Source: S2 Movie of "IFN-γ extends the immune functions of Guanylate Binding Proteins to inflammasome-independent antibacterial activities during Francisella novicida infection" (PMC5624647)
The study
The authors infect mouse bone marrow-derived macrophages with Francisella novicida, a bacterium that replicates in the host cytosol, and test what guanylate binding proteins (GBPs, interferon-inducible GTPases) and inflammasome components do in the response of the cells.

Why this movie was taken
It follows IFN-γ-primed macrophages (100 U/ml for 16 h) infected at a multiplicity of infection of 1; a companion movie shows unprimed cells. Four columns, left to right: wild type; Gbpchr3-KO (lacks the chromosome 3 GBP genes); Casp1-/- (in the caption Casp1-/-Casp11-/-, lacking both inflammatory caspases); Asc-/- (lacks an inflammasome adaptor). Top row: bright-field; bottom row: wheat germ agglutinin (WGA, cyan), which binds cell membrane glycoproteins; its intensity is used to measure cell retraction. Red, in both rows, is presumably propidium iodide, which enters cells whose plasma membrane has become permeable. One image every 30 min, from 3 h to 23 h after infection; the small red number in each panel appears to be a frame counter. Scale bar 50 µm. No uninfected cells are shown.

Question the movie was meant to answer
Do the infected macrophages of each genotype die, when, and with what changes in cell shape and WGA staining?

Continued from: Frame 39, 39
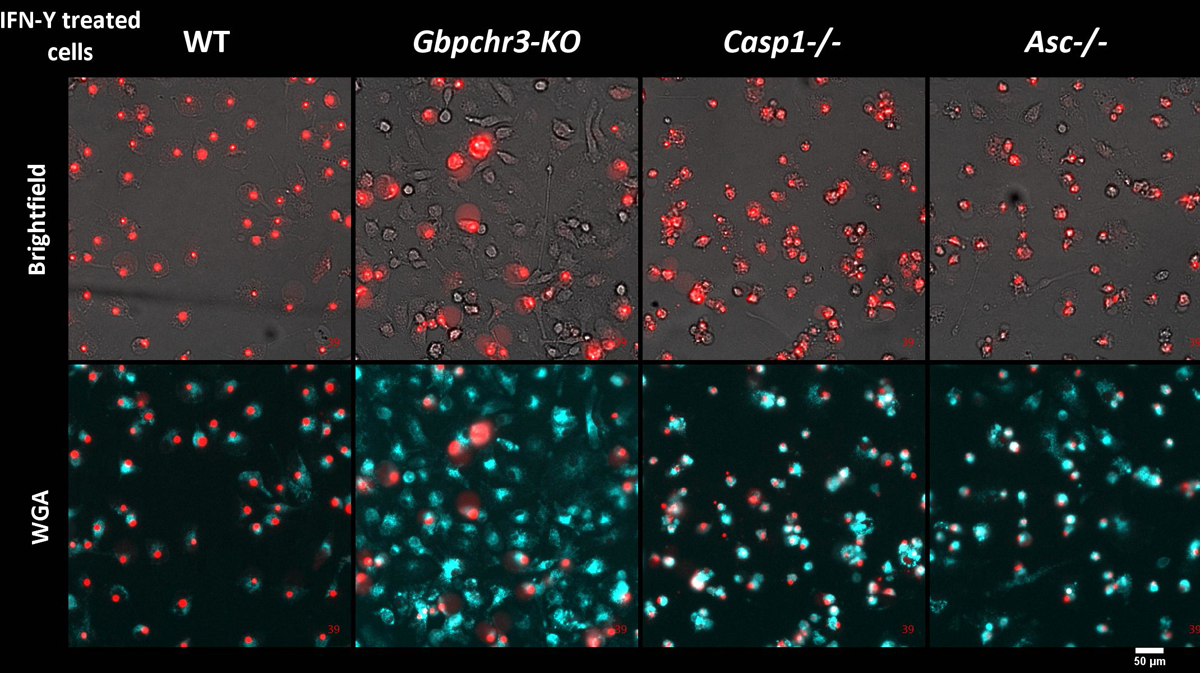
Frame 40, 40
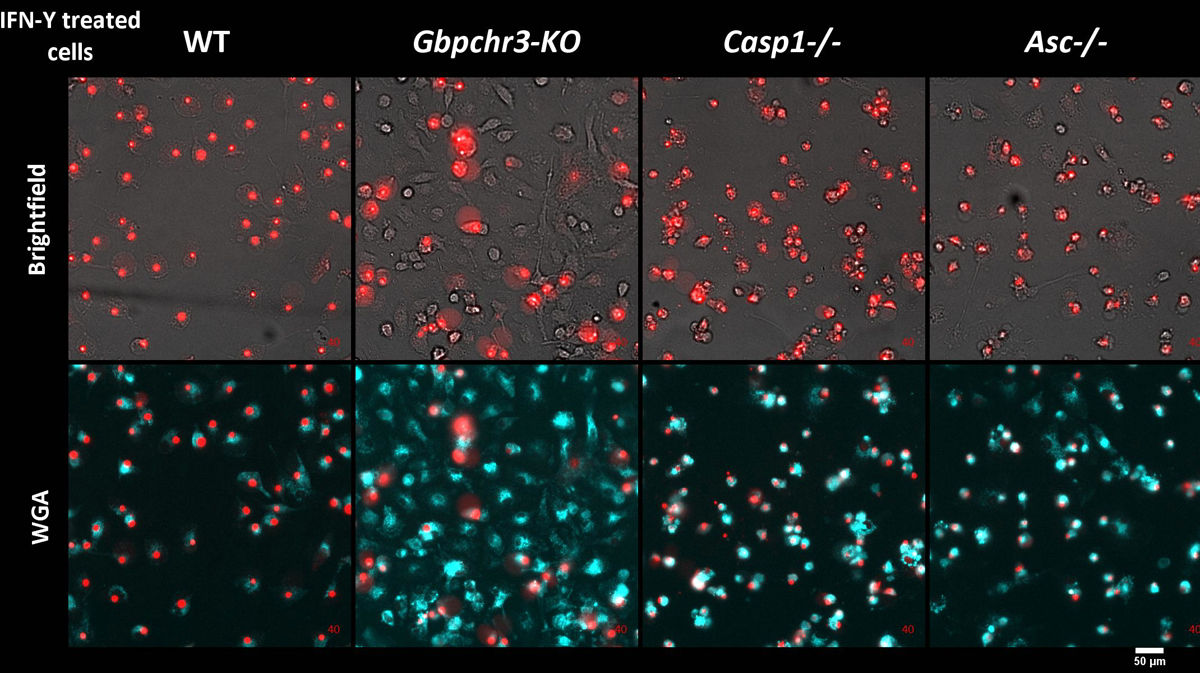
*Gbpchr3-KO* macrophages are still losing membrane integrity at about 22.5 h, and not every death looks alike. Within this 30 min step, a large, flat cell that had excluded dye now shows a dim nucleus and a faint, granular stain across its spread body, without ballooning. It may have been caught early in dye entry, or its membrane may have failed without swelling, so ballooning is not a reliable sign of pyroptosis here. Elsewhere, an already rounded, weakly stained cell becomes brightly dye-filled, again placing rounding before full permeability.

Living *Gbpchr3-KO* neighbours remain active: the two large corpses change position around a WGA-bright cell lying between them, and two other ballooned corpses lose much of their swollen, dye-filled halo beside WGA-bright cells. Handling by phagocytes probably contributes, but simple rupture could do the same.

*Asc-/-* macrophages, *Casp1-/-* remains and wild-type corpses show no clear new deaths, so the slow *Asc-/-* decline is not measurable over one step.

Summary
IFN-γ-primed macrophages meet *Francisella novicida* with layered death pathways. From other work, GBPs help expose bacterial DNA to AIM2 (PMC9338265), which signals through ASC to caspase-1 and gasdermin D.

Most wild-type macrophages were already swollen and permeable at 3 h, as expected of pyroptosis; dye-positive nuclei rose from about 32 to 47 by 7.5 h, then levelled off. Their nuclei stayed dye-positive to 22.5 h while cytoplasmic staining faded. *Casp1-/-* macrophages retracted, blebbed and concentrated WGA from 3 to 8 h; permeability followed mainly between 5.5 and 13 h, with little further rise. This fits apoptosis with secondary necrosis, probably through ASC and caspase-8, as shown in caspase-1-deficient macrophages for another inflammasome (PMC5830643).

*Gbpchr3-KO* macrophages stayed mostly spread until about 9–10.5 h, then died singly, many by abrupt swelling. Death sped up after about 17.5 h, from about 11 to nearly 30 dye-positive cells, among many still dye-free. This is compatible with delayed pyroptosis or bacterial damage. *Asc-/-* macrophages were mostly spread at 8 h, retracted by about 13 h, and became permeable from about 10 h onward, reaching nearly 40 bodies, without widespread ballooning.

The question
The movie answers this partly. All four populations die, but at different times and in different forms. Wild-type cells lie swollen and permeable without strong WGA concentration (clocks 1, 6). *Casp1-/-* cells retract into WGA-bright bodies before dye entry (clocks 1, 11, 21). *Gbpchr3-KO* cells die late and asynchronously, often ballooning, and many survive (clocks 25, 34, 40). *Asc-/-* cells round up and become WGA-bright, then permeable (clocks 16, 21, 25, 40).

Most wild-type lysis precedes the movie, so its onset is missed. In the unprimed companion movie, wild-type cells are nearly dye-free at 3 h and lyse mainly from about 5.5 to 9 h, so priming probably advances their death. Without visible bacteria, uninfected controls or caspase readouts, neither infection as the cause nor the executioner is established.

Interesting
1. *Asc-/-* macrophages retract before permeability, some staying dye-free for hours, resembling slow *Casp1-/-* death. An ASC-independent apoptosis-like route or bacterial toxicity could explain this. I am confident of the order for the population, not the cause. Test uninfected primed *Asc-/-* cells, caspase-3/7 reporters, and caspase inhibition.

2. *Gbpchr3-KO* deaths are scattered over more than 12 h beside dye-free neighbours, and rounding can reverse. Bacterial load or a variable AIM2 threshold could set each cell's timing. Unprimed *Gbpchr3-KO* and *Asc-/-* fields end with more dye-positive cells (about 60 each, against nearly 30 and 40), so priming may also restrain death by other defences, though these are single fields. Track fluorescent bacteria and ASC specks in single cells, and add gasdermin D loss.

3. *Gbpchr3-KO* corpses shift, collapse or lose dye among living neighbours (from about 13 h), whereas wild-type corpses largely persist where few living cells remain. Surviving macrophages may clear corpses, perhaps taking up bacteria with them. Contact is likely; engulfment is unproven. Test with labelled corpses, a phagosome marker and cytochalasin D, or by adding healthy macrophages to wild-type corpses.

